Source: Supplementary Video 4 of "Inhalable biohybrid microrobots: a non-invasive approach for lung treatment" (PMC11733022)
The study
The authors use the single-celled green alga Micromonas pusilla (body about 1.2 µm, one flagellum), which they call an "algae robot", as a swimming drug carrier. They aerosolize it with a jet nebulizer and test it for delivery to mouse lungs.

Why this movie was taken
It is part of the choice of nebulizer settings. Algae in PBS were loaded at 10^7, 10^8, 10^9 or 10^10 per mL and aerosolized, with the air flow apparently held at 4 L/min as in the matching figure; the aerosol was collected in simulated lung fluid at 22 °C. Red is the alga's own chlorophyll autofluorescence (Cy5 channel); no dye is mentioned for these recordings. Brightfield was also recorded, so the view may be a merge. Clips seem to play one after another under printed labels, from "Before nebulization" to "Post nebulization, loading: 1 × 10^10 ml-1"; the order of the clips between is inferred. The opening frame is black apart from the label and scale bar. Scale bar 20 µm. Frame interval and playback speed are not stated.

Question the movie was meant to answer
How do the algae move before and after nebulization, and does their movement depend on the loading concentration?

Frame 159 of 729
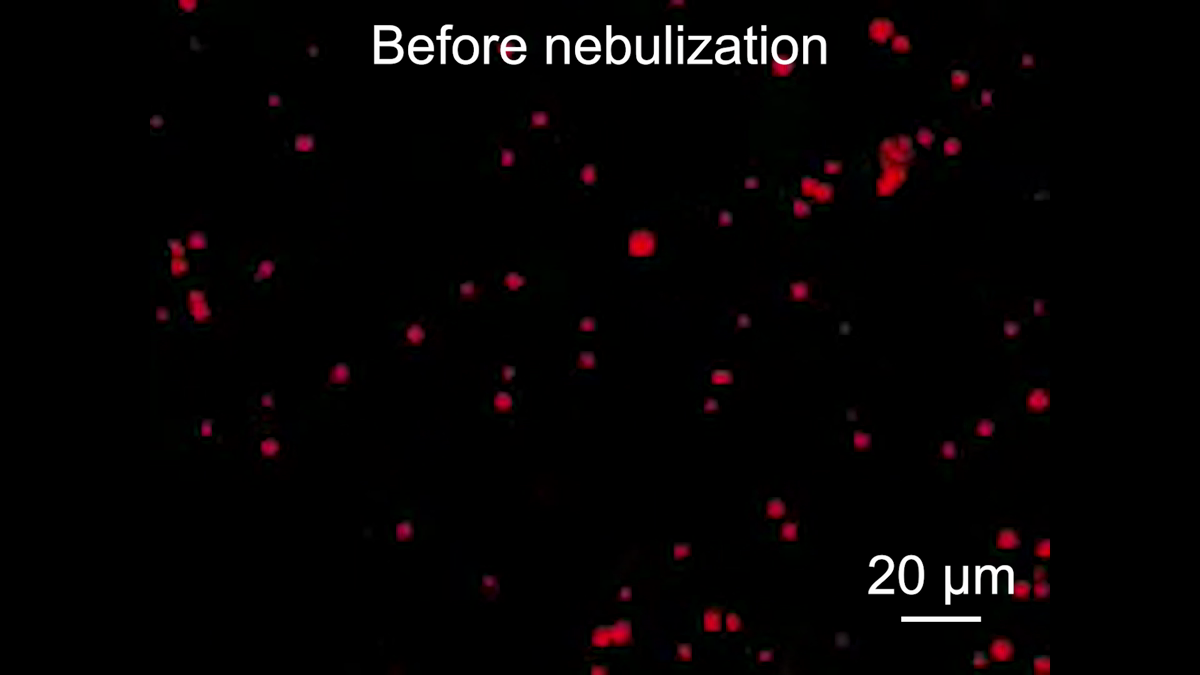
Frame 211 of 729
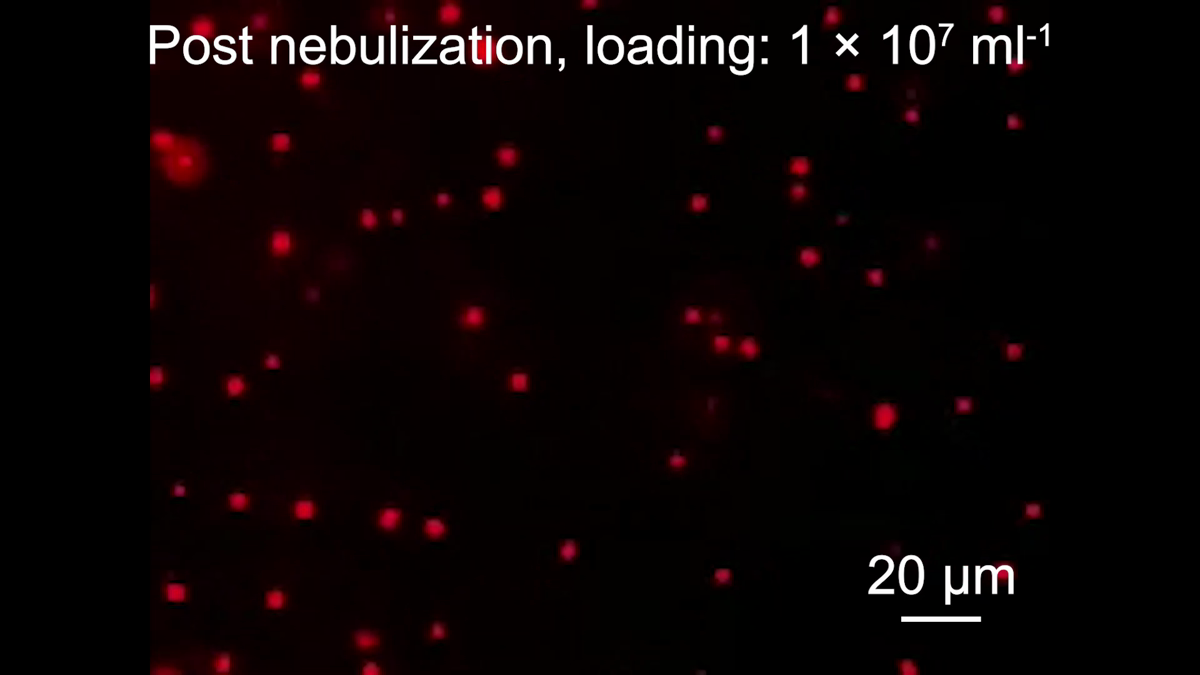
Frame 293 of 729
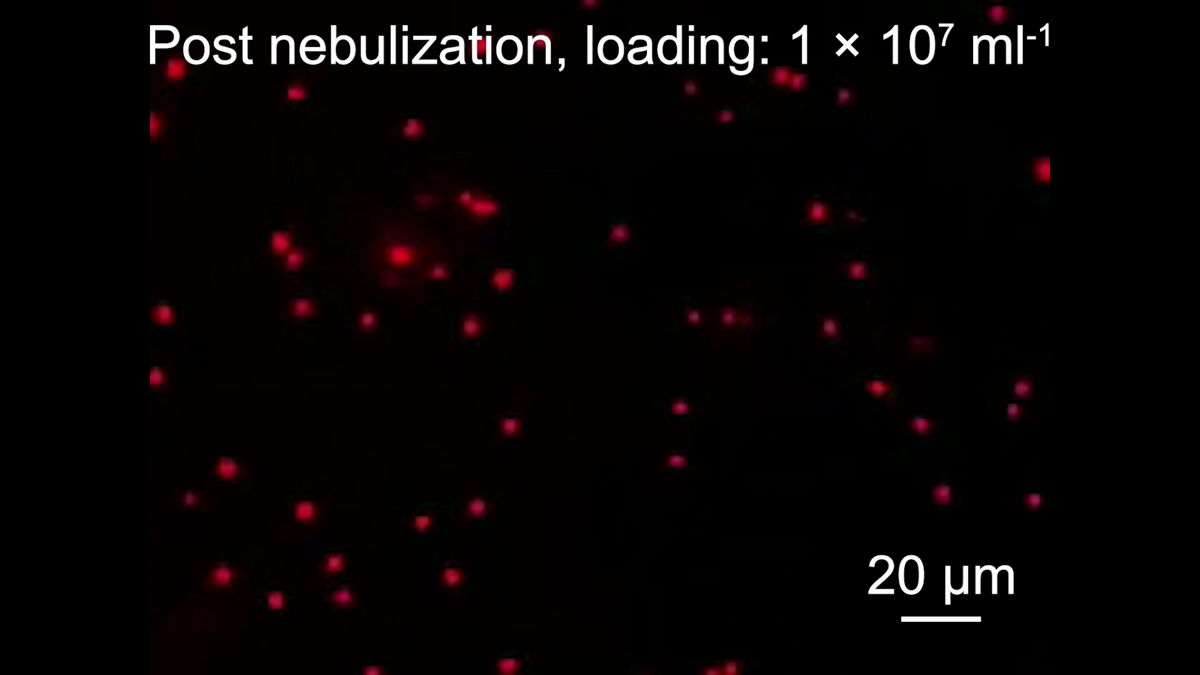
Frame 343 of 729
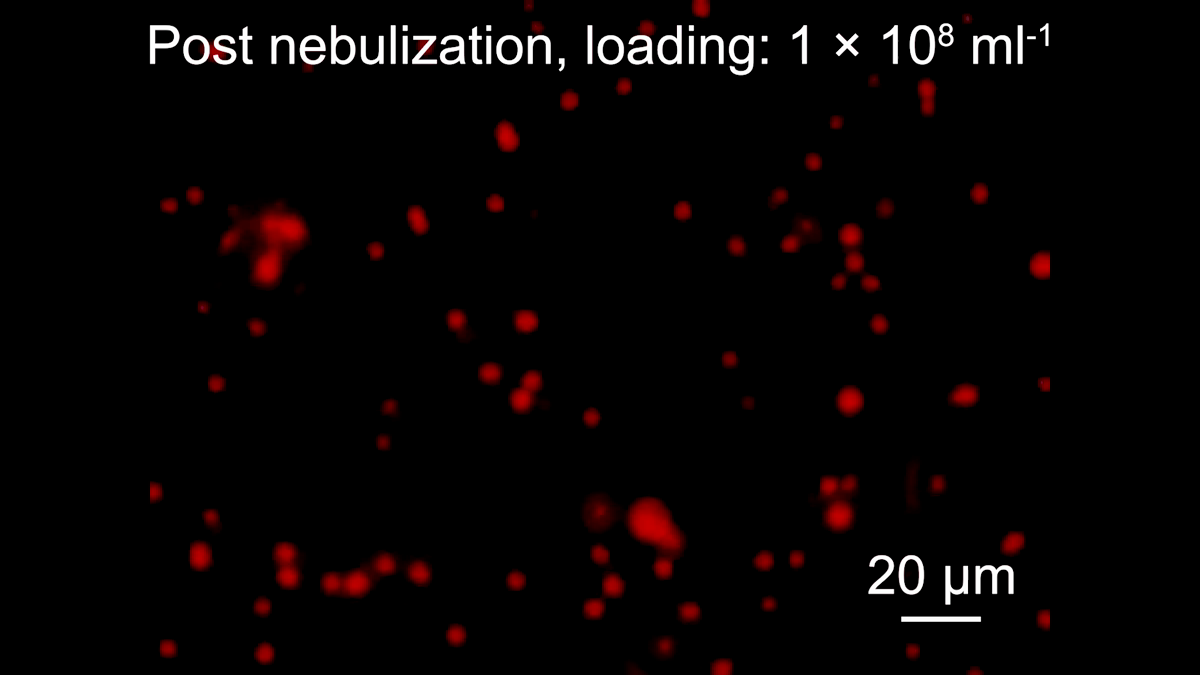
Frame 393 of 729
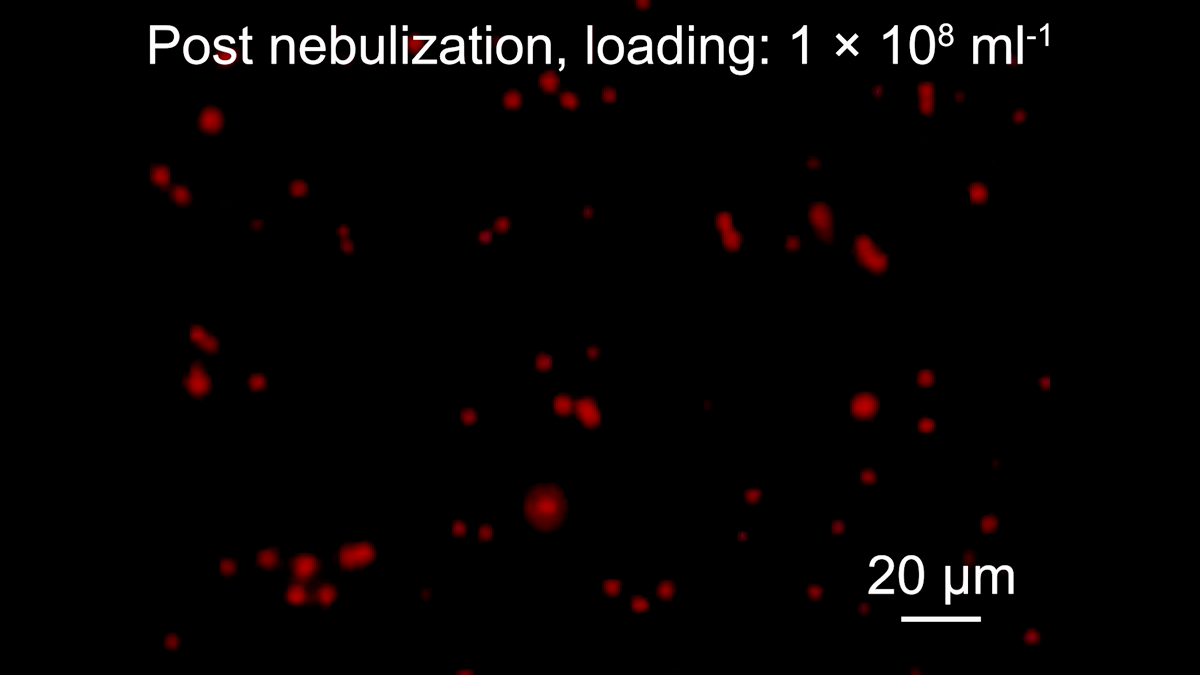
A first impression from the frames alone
Every full circle turns clockwise, before and after nebulization. The tracking notes record 111 of 111 full circles as clockwise, including in the clips where the pace halves. One handedness needs a chiral swimmer and suggests that nearly all circling cells lie against the same face of the chamber. Mixed upper and lower surfaces should give both senses. E. coli is known to circle clockwise beside a solid wall. Whether this one-flagellum alga uses similar counter-rotation is inference. If so, handedness and radius would report an intact flagellum and height above the surface, independently of playback speed.

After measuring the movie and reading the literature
Tiny one-tailed algae circle only clockwise
In four movies of a micrometre-sized alga, 208 of 209 tracks that completed a loop turned clockwise, and the one exception looks like a tracking mix-up; why they share one direction, possibly a surface acting on a swimmer with a fixed twist, was not tested.

Three tests that would settle the cause could not be run: no movie shows the opposite wall, the image orientation or the flagellum. What follows separates what is seen from what is guessed.

Seen. Micromonas pusilla is a green alga about one micrometre long with one flagellum. Its cells cross the field in long runs or swim in loops. In Video 4, 24 of 25 full-circle tracks are clockwise. The exception lies among touching cells and looks like an identity swap. Mirroring positions swapped the counts exactly, reversed time flipped the sense, and shuffled frames gave no circles. I did not reach the quoted 111 circles, and the first three clips, mostly straight runs, give only four.

The result repeats in all three other testable movies, 184 of 184 tracks, although 154 come from one brightfield lung-fluid clip; without it the count is 30 of 30. Altogether 208 of 209 tracks in 13 clips are clockwise. Tracks are not cells, so the number of independent cells is smaller. Video 1 compares media without naming nebulization, so nebulization seems not to be needed. Two reused clips were left out.

Inferred. A swimmer with a fixed twist, close to one chamber face, would be steered to one side, as E. coli is. In support, circling tracks have steadier brightness in 11 of 13 clips and lower speed in 12 of 13, and 15 tracks pass between straight and circling. Against, brightness goes the other way in two clips, speed reverses in one and barely differs in four, and my smoothing understates speed on tight circles by about a fifth. A fixed asymmetric beat, as in sperm, would give the same circles. Some cells may be tethered: about 30% of multi-turn lung-fluid tracks have nearly fixed centres, though most wander. The microscope is, by general knowledge, inverted and mirroring is unstated, so this clockwise cannot be matched to that of E. coli. That handedness reports an intact flagellum is untested.

The source paper's searched text discusses speed and motile fraction, not circling. The example tracks I viewed are open arcs or nearly straight, while 179 of 262 moving tracks in its lung-fluid clip turn more than half a circle. Speed comparisons may partly reflect how many cells lie near a wall; this too is inference. Fig. 1 was not opened.

Nine searches found no open report of circling in Micromonas, but older flagellar work was out of reach. This is a well-supported observation, a new species showing a known kind of behaviour, with its cause open.

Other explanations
1. Asymmetric flagellar beat with a fixed side to the wall, as in sperm (about 25%). Same circles; only flagellar imaging separates it.

2. Intrinsic helix seen end-on with all cells heading one way along the light axis (about 10%). Against: tracks last up to about 9 turns and 4 s, usually with steady brightness. No light control exists.

3. Cells spinning on a tethered flagellum (about 5% as the main cause; likely for some). Against: in SLF 70% of 93 multi-turn tracks move their centre more than 0.3 R per turn and 43% end more than 1 R away. For: 30% have nearly fixed centres, and most radii are small (median 3.9 µm).

4. Vortex flow or drift (about 2%). Static cells sit beside circlers in most clips (none found in Video 8 0 h or Video 1 L1), and circles have separate centres.

5. Tracking or display artefact (about 2%). Controls in a check. A mirrored display would rename the sense, not unify it.

6. Other or mixed causes (about 1%).

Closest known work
Nearest opened: PMC4438609. E. coli circles CW near a solid boundary and CCW near a liquid-air interface, by counter-rotation of body and flagella. Same: one-handed circles. Differs: a bacterium, simulated, with known wall type. Left as new: the one-handed circling itself in Micromonas.

PMC8249298 (opened): an asymmetric planar sperm beat gives circular paths. Same: eukaryotic flagellum. Differs: sperm, beat resolved in 3D.

PMC6739365 and PMC5308837 (openings only): bacteria circling at surfaces; chiral swimming in trypanosomes and Leishmania.

Untested lead from memory: Omoto and Witman 1981, central-pair rotation in Micromonas. Nine searches found no open paper on Micromonas circling; older and closed papers were out of reach.

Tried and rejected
Opposite-handed circlers: two candidates, both in crowded groups, judged swaps by eye (33, 34). Tracker bias: mirror, reversal and shuffle (26). Tethering as the general cause: most centres wander, though 30% of SLF multi-turn tracks do not (32). Nebulization as the cause: Video 1 media clips circle CW and name no nebulization (20). All Video 5 clips as independent: two are reused (15). Wall identity from handedness: not possible without image orientation. Equal strength in all five clips: three are nearly all straight (14).

